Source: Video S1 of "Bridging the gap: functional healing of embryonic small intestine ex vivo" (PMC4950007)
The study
The authors cut proximal small bowel (forming jejunum) from embryonic day 14 wild-type CD1 mice into 2–3 mm tubes. They place them in pairs, end to end with a small gap, on semipermeable supports fed with serum-free medium, and test whether two segments can join and work as one organ. A nylon suture threaded through both lumens keeps a pair aligned.

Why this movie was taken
It examines the behaviour of a living pair on day 3 of culture. The image is a single light-microscope view without fluorescent markers; colours are not reporters. The blue line is the suture; one segment lies to the left and one to the right. The file name does not give the video number; the suture and paired segments point to S1, as S2 shows freshly explanted embryonic day 17 jejunum. Whether this pair received the growth factor R-spondin 1, used in some experiments, is not stated. Frame interval and scale are not given; many frames are duplicates.

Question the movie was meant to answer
Do the segments move during the recording, and if so, how does movement in one relate in place and time to movement in the other?

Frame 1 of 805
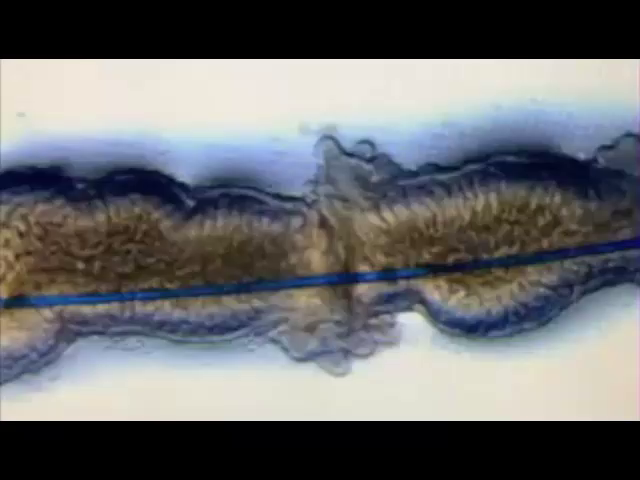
Two lengths of fetal jejunum lie end to end on a suture threaded through both lumens, three days after explantation at embryonic day 14. Each tube has a pale-edged outer wall, where mesenchyme and differentiating smooth muscle lie, around a denser mucosa. Finger-like projections crowd that mucosa and point inward from the wall in both segments, most clearly in the right one. They are most likely villi, which would mean that epithelium and mesenchyme have kept developing in culture, since villi are only beginning to form at the age of explantation.

In fetal mouse gut at about this stage, other work shows that circular muscle contracts spontaneously. Calcium waves spread between coupled muscle cells, at first without needing nerves; interstitial cells of Cajal take over pacing around birth. Cutting the tube breaks that path, so the movie asks whether movement in one segment is matched, in place and timing, by movement in the other.

At the join, the cut ends meet in a ruffled collar of tissue and no open gap is evident, but contact does not prove that muscle or lumen is continuous. The left wall is scalloped, and the right segment bulges beyond a narrow neck beside the join. These may be contracted rings or fixed folds; a single frame cannot tell.

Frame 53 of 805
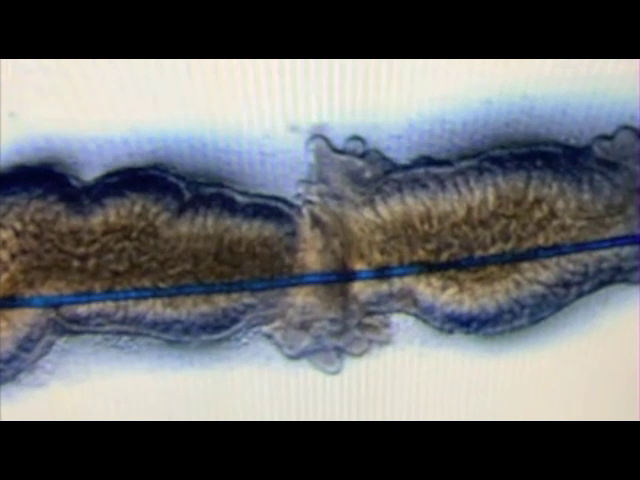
The left segment is starting to contract in two places while the right segment relaxes beside the join. About one and a half tube diameters from the collar, a shallow dip in the left upper wall deepens steadily into a sharp cleft, the wall on either side domes outward, and the crease in the opposite wall moves inward nearby. Narrowing from both sides fits a ring of circular muscle better than one-sided bending, so at least some of the scalloping is active contraction. A weaker band tightens right beside the collar, where the upper wall sinks into a slope and grows denser.

In the right segment, the deep notch in the lower neck and a slight dip opposite it fill out together and the bulge flattens. Both walls widening at one level is what a releasing ring does, so the right segment was probably already contracting when the movie began; passive stretch is less likely, because nothing pulls on it visibly.

The collar, both tubes and the suture shift mostly together, and an even thread gives no mark for sliding along it. The displacement is therefore no evidence that the left segment is dragging the join.

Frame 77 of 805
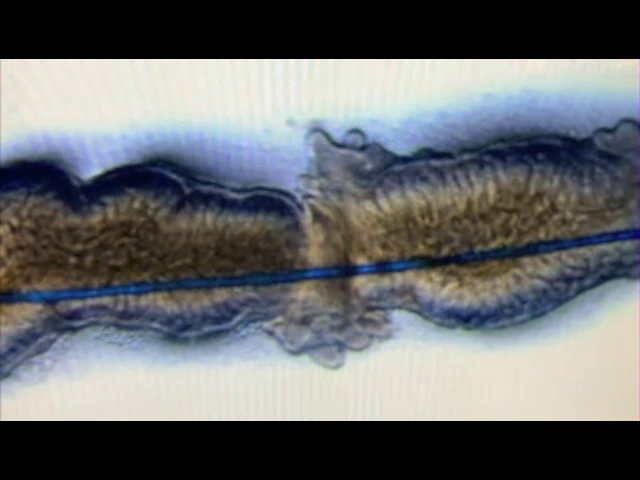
The left segment stays contracted at its cleft, while the band that tightened beside the collar is moving away from the join. The cleft in the upper wall holds and deepens slightly. Nearer the join, the lowest point of the upper wall shifts outward along the tube as a shallow new dip, and the end next to the collar rounds up again behind it. Muscle at the cut end is probably releasing as its neighbours are recruited, as expected if excitation spreads between coupled muscle cells, although some buckling between the two bands could add to the scalloping.

The right segment keeps nearly the same relaxed outline and villus pattern. It rises together with the suture and the left segment, so that displacement is a shift of the whole preparation or view, not contraction. Activity in the left segment has no visible matching contraction across the join at this stage.

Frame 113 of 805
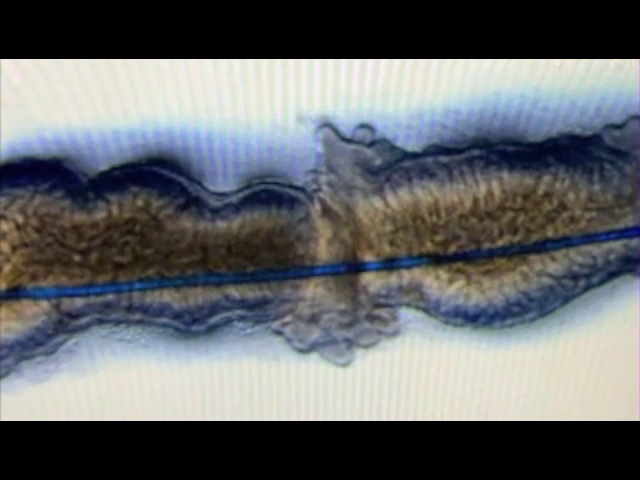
The left segment is now contracting most strongly in a second band, between the original cleft and the join. The shallow dip deepens steadily into a broad trough while its lowest point keeps moving away from the join, and the wall between trough and collar domes outward behind it. This is the band that began beside the collar, so the contraction is travelling from the cut end toward the original cleft, as excitation spreading through coupled circular muscle would. The first cleft persists, perhaps slightly softer. The opposite wall moves in much less, so this ring is either uneven or partly hidden by the tube's angle; some buckling also remains possible.

The collar moves slightly away from the left segment's body, probably because squeezing a band lengthens the end of the tube.

The right segment stays relaxed beside the join and keeps its bulge. Late in the interval, however, its upper wall starts to sink slightly and becomes denser far from the join, near the edge of view. That is probably the start of a contraction there, well away from the left segment.

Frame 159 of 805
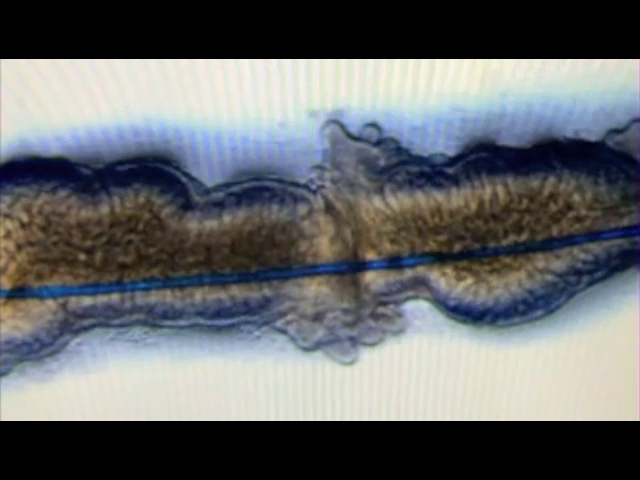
A contraction reaches the right segment's neck, and it seems to come from the right segment's own far end. The dense, slightly dipped stretch of its upper wall first lies near the edge of view and then extends toward the join, arriving only late in the interval. A new dip then forms in the upper wall just beyond the collar and a notch deepens in the lower neck at nearly the same level, leaving the tissue beyond bulging more sharply. Indentation from both sides points to a ring of circular muscle tightening rather than passive bending.

The left segment's activity is moving the other way. Its original cleft grows shallower, and the trough that began beside the collar sharpens and shifts further from the join as the end of the tube broadens behind it.

The right contraction therefore follows the left's in time, but not as one wave running through the join: the left band is receding when the right neck tightens, and the collar keeps its width. A rhythm belonging to the right segment explains this most simply, though a delayed response to stretch remains possible.

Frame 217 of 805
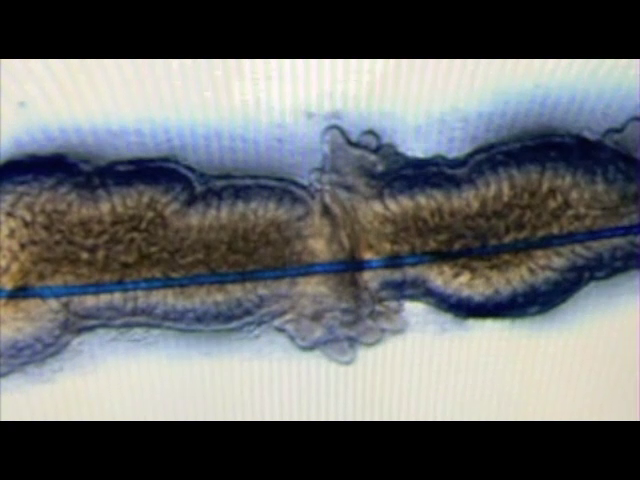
The left segment is relaxing while the right segment's contraction turns and moves away from the join. On the left, the original cleft nearly smooths out and the later trough refills steadily while drifting toward the dome beside that cleft. Circular muscle there has probably lowered its calcium and let the stretched tissue recoil.

In the right segment, the upper dip broadens away from the join, and the wall beyond it changes from small humps into one smooth dome. The lower bulge shifts the same way and becomes shallower, and a new crease appears on its far side late in the interval. The lower notch at the neck softens, so muscle near the join is probably releasing as more distant muscle tightens. This resembles a contraction travelling out from the cut end, although the upper and lower walls do not change at the same level, so the ring may be oblique.

The left wall right beside the collar stays rounded and relaxed throughout, even while the muscle just across the join is contracting. Excitation at the right cut end therefore did not produce a visible contraction in the left segment this time.

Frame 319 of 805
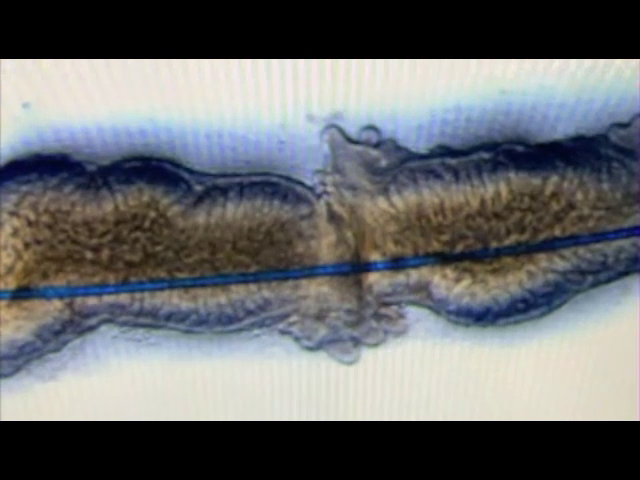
The right segment's narrowing moves to the far part of the tube and then eases, while its neck relaxes behind it. The upper wall beside the collar rises outward and its dip creeps away from the join until that stretch is almost straight; by the end, only the wall near the edge of view is still drawn in. The far side of the lower bulge flattens inward first, then fills out again as its wall loses density, probably as muscle thins on relaxing. Circular muscle thus releases in sequence outward, with the upper wall later than the lower, as in an oblique ring.

The left segment is also resetting. A faint remnant of its travelling trough reaches the dome beside the original cleft and fades there. Its lower crease slides back toward the join, reversing its shift during contraction. The original upper cleft partly returns, with a rounded dome beside it. This could be the resting scallop or early reactivation; continued deepening would favour the latter.

The collar stays nearly still without constricting, so this episode ends without direct evidence that excitation passed through the join.

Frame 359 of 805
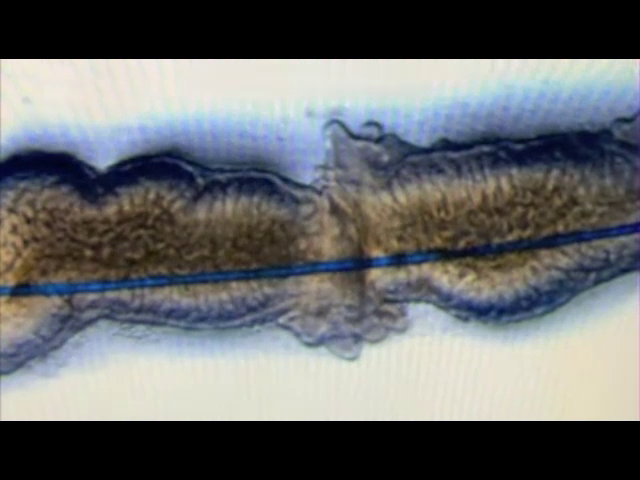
The left segment is starting a second contraction at the same site as its first. Its original upper cleft deepens progressively into a sharp notch, most clearly late in the interval, while the walls on both sides round up and the villi beneath the dome nearest the join fan out. This settles the earlier doubt: the cleft's partial return was early reactivation, not just a resting scallop. Repetition at one spot suggests a preferred initiation site, probably a patch of readily excitable circular muscle, although a local weakness or fold could also fix where the wall creases.

The opposite wall hardly moves beyond the overall drift, so the tightening still looks uneven around the tube. Right beside the collar the upper wall begins to slope more steeply inward, as it did early in the first contraction, so a second band is probably starting at the cut end.

In the right segment, the last narrowing near the edge of view refills and the outline relaxes, with no clear new constriction. The left cleft is active first this time; whether the right follows, and where the two bands beside the join start, will show how closely the segments are tied.

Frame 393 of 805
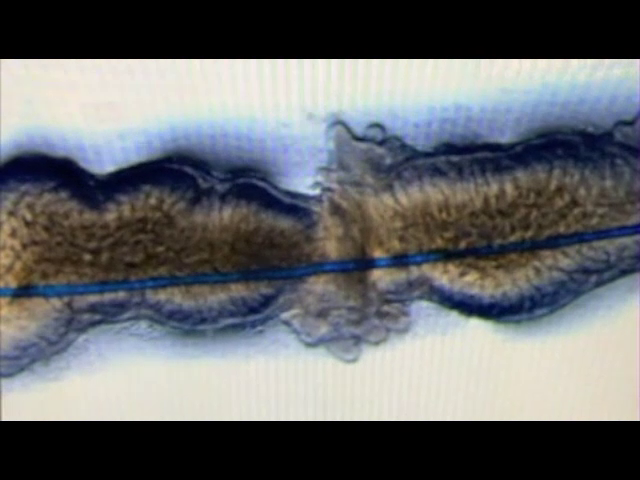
Both segments are now tightening beside the join, at nearly the same time. In the left segment, the upper wall next to the collar sinks into a steep slope, and the mucosa there darkens as tissue is probably packed together, while the stretch between this slope and the original cleft is pushed outward and only creased. The cleft itself opens into a wider notch. The new band therefore lies at the cut end, about one and a half tube diameters from the cleft, so it probably arose separately instead of spreading from it.

The opposite wall now takes part: late in the interval it dents, and a shorter, rounder bulge forms between that dent and the collar. This favours circular muscle over one-sided buckling, although the walls do not dent at the same level.

In the right segment, the near flank of the lower bulge flattens inward and its wall becomes denser, and the bulge's deepest point shifts away from the join. This progressive change on the lower wall is probably the start of contraction, although the upper wall is only beginning to move. The collar edges slightly toward the right segment, probably pushed as the left end lengthens, so passive deformation may add to it.

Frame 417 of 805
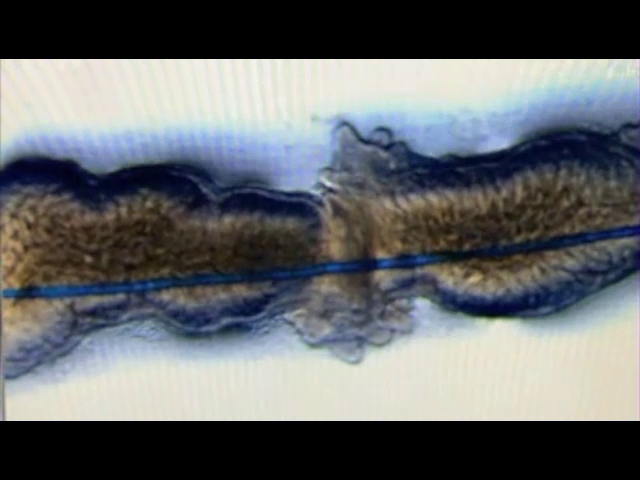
The right segment's contraction beside the join now involves both walls. Its upper wall, nearly straight until early in the interval, sinks into a dip beyond the collar and becomes denser, starting slightly farther out and then spreading to the collar, while the wall farther out rises into a dome. On the lower side, where tightening began first, the flattened stretch has already moved from the neck onto the middle of the bulge. The two walls are again out of step, as in an oblique ring.

In the left segment, the band beside the join is at its strongest and starting to move away from the collar: the lowest point of the upper wall shifts outward and the dip ends in a step against the dome beyond. The original cleft grows shallower as its shoulders subside, probably because muscle there is releasing.

The right lower wall began to tighten at about the same time as the left band, so the upper dip's later appearance is not a left-then-right delay. Near-simultaneous starts on both sides could mean a shared trigger at the join or two rhythms that happen to meet. The collar shows no constriction of its own.

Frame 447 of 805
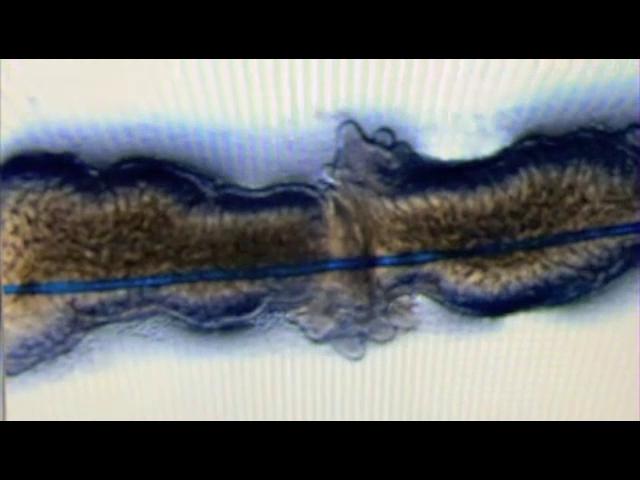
The right segment's second contraction beside the join is strengthening and spreading away from it, as the first did. The dip in its upper wall deepens and broadens outward, leaving a steeper shoulder at the distant dome, while the far side of the lower bulge flattens inward. Both walls now take part, so circular muscle is probably tightening, though at different levels above and below, as in an oblique band. This weakens the earlier suggestion of bending.

In the left segment, the band that began beside the collar is travelling away from the join, as in its first contraction. Its sharp step becomes a broad trough whose lowest point moves outward along the tube, and the wall next to the collar rises into a low bump behind it. The opposite wall stays dented on the join side of its bulge. The two segments' contractions therefore overlap in time but move in opposite directions, both away from the join.

The collar shifts little and does not constrict. Waves leaving the join on both sides would follow from a common starting point there, or from each cut end starting its own.

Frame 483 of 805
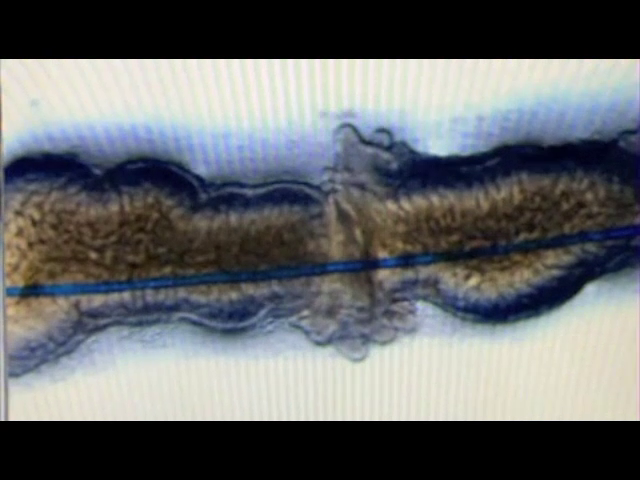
The right segment's second contraction is moving away from the join, while muscle behind it releases. The dip in its upper wall beside the collar grows shallower and the distant dome subsides until the wall is nearly straight. On the opposite side, the far flank of the lower bulge tightens progressively into a crease, leaving the bulge shorter and rounder. Circular muscle is probably relaxing near the join as more distant muscle contracts, repeating the outward sequence seen before, though the upper and lower walls again change unequally.

The left segment is relaxing beside the join, where the wall fills into a low bump, but its travelling band is still active farther out. The trough's step moves on to the foot of the dome beside the original cleft and sharpens there, and the lower dent nearest the collar smooths. The crisper outline of the dome probably reflects this arriving band, although an early third contraction at the cleft cannot be ruled out.

Both segments are thus carrying contractions away from the join at once. The collar still does not constrict, so the frames cannot tell a shared origin from two separate ones.

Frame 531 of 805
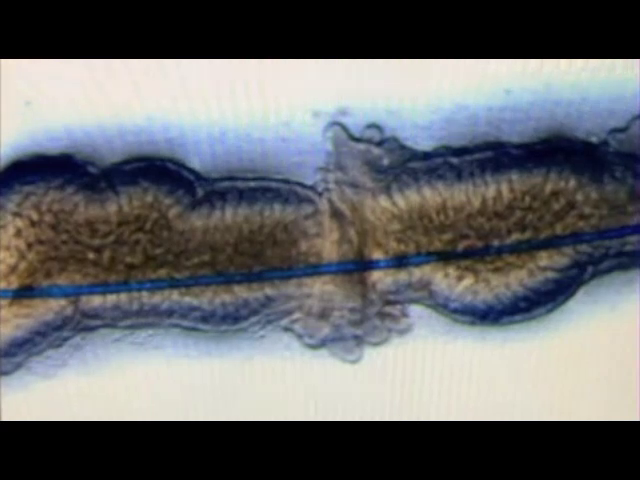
Both segments are relaxing after the second contraction, and the right one releases first where it had tightened beside the join. There the upper wall rises gradually until its dip is almost gone. The wall also loses density, and the villi beneath stand out more distinctly, as expected if shortened muscle lengthens and crowded tissue spreads out. The crease beyond the lower bulge remains, and a notch shows opposite it near the edge of view. Muscle farther from the join may therefore still be contracted, consistent with the outward sequence seen twice.

In the left segment, the wall beside the join finishes recoiling: its low upper bump levels out and the lower dent smooths away. The step at the foot of the dome, where the travelling band arrived, holds early in the interval and then starts to soften. The original cleft persists but does not clearly deepen, so an early third contraction is not yet supported; resting tone or a fixed fold could hold it.

The collar and right segment move slightly toward the left segment beyond the general drift, probably because the left tube, lengthened while squeezed, is shortening again as it relaxes.

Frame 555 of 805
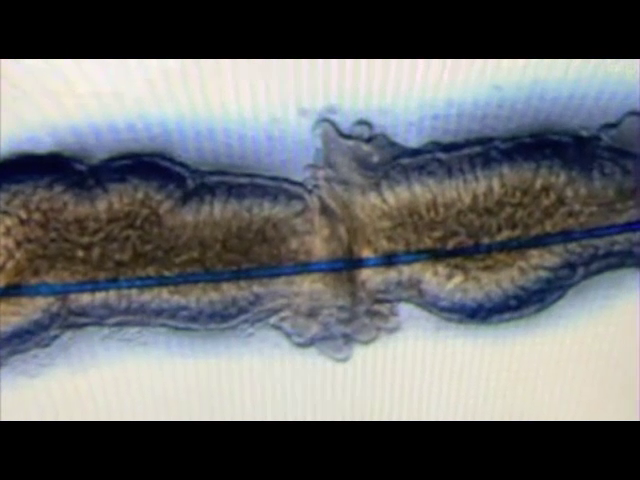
Both segments are now largely quiet between contractions. The left segment's wall is still settling: on the join side of the dome beside its original cleft, the step becomes lower and the wall runs as a straighter slope into the collar, probably the last recoil of muscle reached by the second travelling band. The cleft itself stays about as deep or becomes slightly shallower, so a third contraction has not visibly begun. Its persistence at rest suggests that a fixed fold or steady tone marks the site where contractions start.

In the right segment, the upper wall beside the join stays nearly straight and the lower bulge keeps its shape, with the crease on its far side still present. That crease may now reflect resting shape as much as remaining contraction.

Most of the remaining displacement is shared by both segments and the collar, so it is drift. Both segments resting together follows from their second contractions having started together; so brief a pause cannot tell a linked rhythm from two separate ones.

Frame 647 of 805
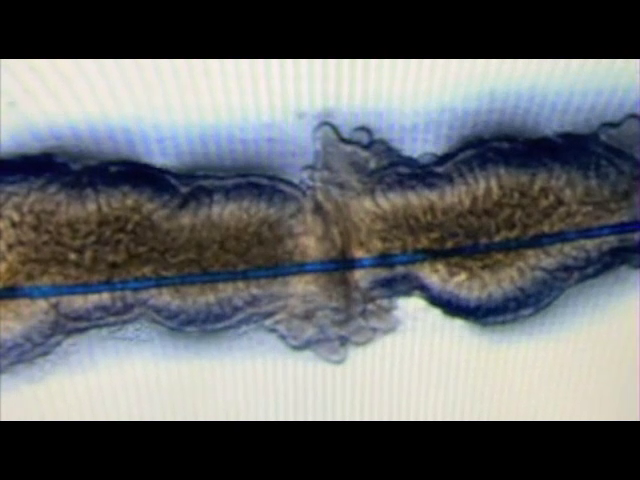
The right segment is contracting again beside the join, and the left segment has started at a new place. In the right, the upper wall near the edge of view sinks and darkens first, then the lower neck tightens into a deeper, denser notch. Late in the interval the upper wall beside the collar sinks at nearly the same level as the notch, and the wall beyond bulges above and below. Two-sided tightening makes a circular muscle ring likely, more clearly than in the second contraction.

In the left segment, activity starts well away from the join this time. The dome beside the original cleft subsides as the upper wall there is drawn inward, and the lower wall flattens and dents, leaving a rounded bulge toward the join. The cleft smooths away as its shoulder sinks, so it is probably held by tone rather than being the fixed fold I suggested. The wall beside the collar stays relaxed, unlike the first two left contractions, which had a band there from the outset.

The left dome and the far right wall begin at about the same time, before the neck at the join. The join was therefore not the common starting point, and an independent rhythm in each segment is the simplest reading; weak coupling remains possible.

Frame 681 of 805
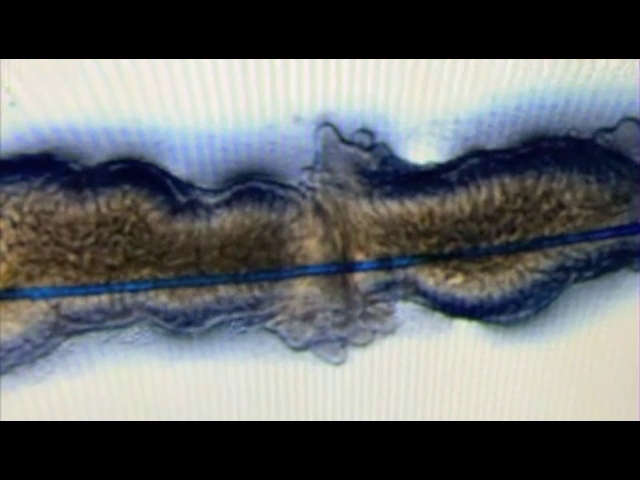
The right segment's contraction is well established beside the join before the left segment's band gets near it. In the right segment, the upper dip beyond the collar sinks further and widens outward, while its wall becomes denser. The near flank of the lower bulge flattens inward and pushes the bulge away from the join, so circular muscle is probably being recruited outward, as in both earlier contractions.

In the left segment, the band that began at the dome deepens into a trough and moves toward the join, the reverse of its first two contractions. The mucosa beneath narrows and darkens, and the opposite wall dents slightly at a nearby level, which favours a ring. The wall between the trough and the collar domes outward ahead of it. The original cleft re-forms only weakly.

The right therefore contracted beside the join without any left band there to trigger it. In mouse jejunum of similar age, calcium waves start at random points and run both ways (PMC11458798), so a change of direction within one segment is not surprising. The collar stays nearly still and unconstricted.

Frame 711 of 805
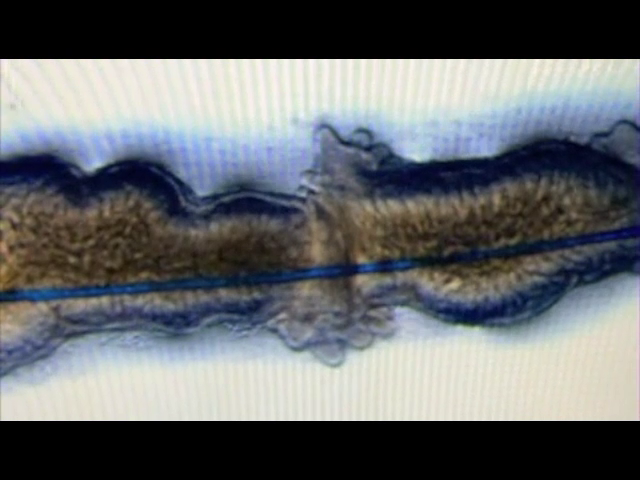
The left segment's third contraction is moving into the last stretch of muscle before the join. The rounded wall between its upper dip and the collar sinks steadily and flattens, while the dip sharpens into a step. The opposite wall dents closer to the collar, shortening its bulge, so a circular band is probably tightening there. The darker mucosa also advances into the pale zone at the join, as if the squeezed tube end were being pushed lengthwise. Meanwhile the original cleft sharpens again, perhaps through renewed contraction at that site.

The right segment's activity is moving away from the join. Its upper wall rises slightly beside the collar but sinks farther out, turning the dip into a nearly straight stretch before a narrower dome.

For the first time both segments' contractions travel in the same direction along the pair, but the right one is ahead, so it cannot be the continuation of the left wave. Overlapping independent rhythms fit best; loose coupling is still possible, and the collar shows no ring of its own.

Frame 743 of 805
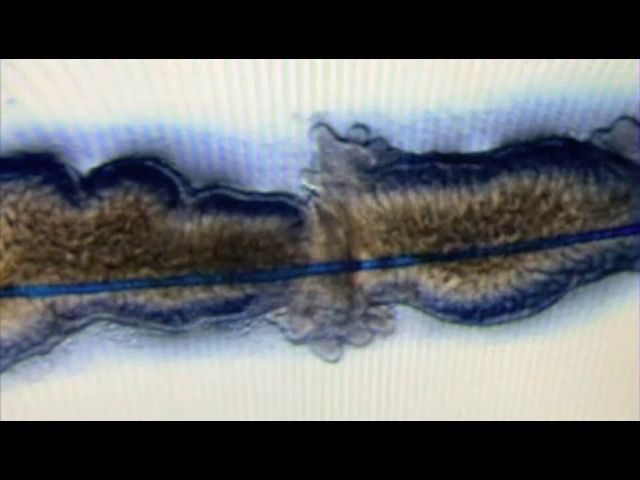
The left segment is now contracting hardest right beside the join, while the right segment relaxes. The last low bump before the collar sinks, the upper wall there becomes dense and drawn in, and the mucosa beneath darkens. The step farther out becomes shallower behind it, so the left band has completed its run to the cut end. The original cleft also grows narrower and deeper, which makes it an active contraction at its usual site rather than recoil. The dent in the opposite wall smooths into one broad, shallow curve, so the ring is again uneven.

In the right segment, the upper wall beside the collar rises and the lower bulge fills out, leaving a shallow dip farther from the join that is also starting to ease. Muscle there is probably releasing in the usual outward order.

The left wave thus reaches the join and no new contraction starts across it. Muscle at the right cut end had contracted shortly before and may still be unexcitable, so this does not prove a block, but it gives no sign that the wave crosses.

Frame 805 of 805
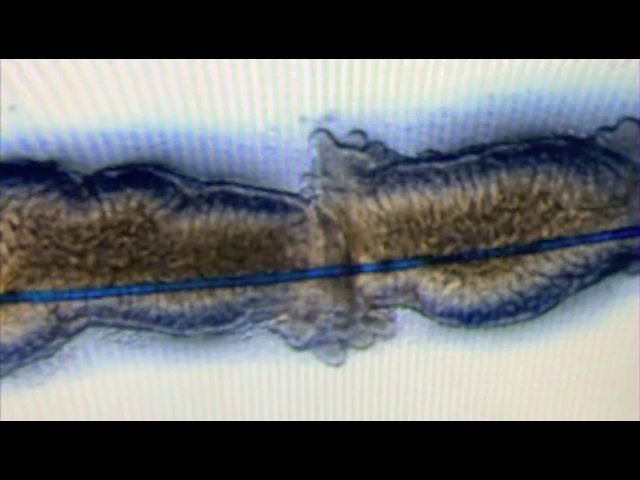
The right segment is at rest well before the movie ends, while the left is still releasing. Early in the interval, the right segment's upper wall straightens beside the join; it then becomes less dense and the folded mucosa beneath stands out more clearly, as expected when shortened muscle lengthens and packed tissue spreads. The lower bulge barely changes, so it is probably mostly resting shape. No new contraction follows the left wave that arrived at the collar.

The left segment holds its contraction beside the join and at the cleft for part of the interval, then releases slowly. The cleft grows shallower, the adjoining dome subsides and the wall evens into a slope toward the collar, but it has not fully recovered in the last frame.

Across the movie the right segment contracts beside the join about every 210 to 250 frames, counting the contraction under way at the start, and the left about every 310 to 370. The timing between them therefore changes each time, and waves that reach the join do not visibly continue across it. Two largely independent rhythms fit best; weak coupling cannot be excluded. Calcium imaging across the join, or cutting it, could separate these.

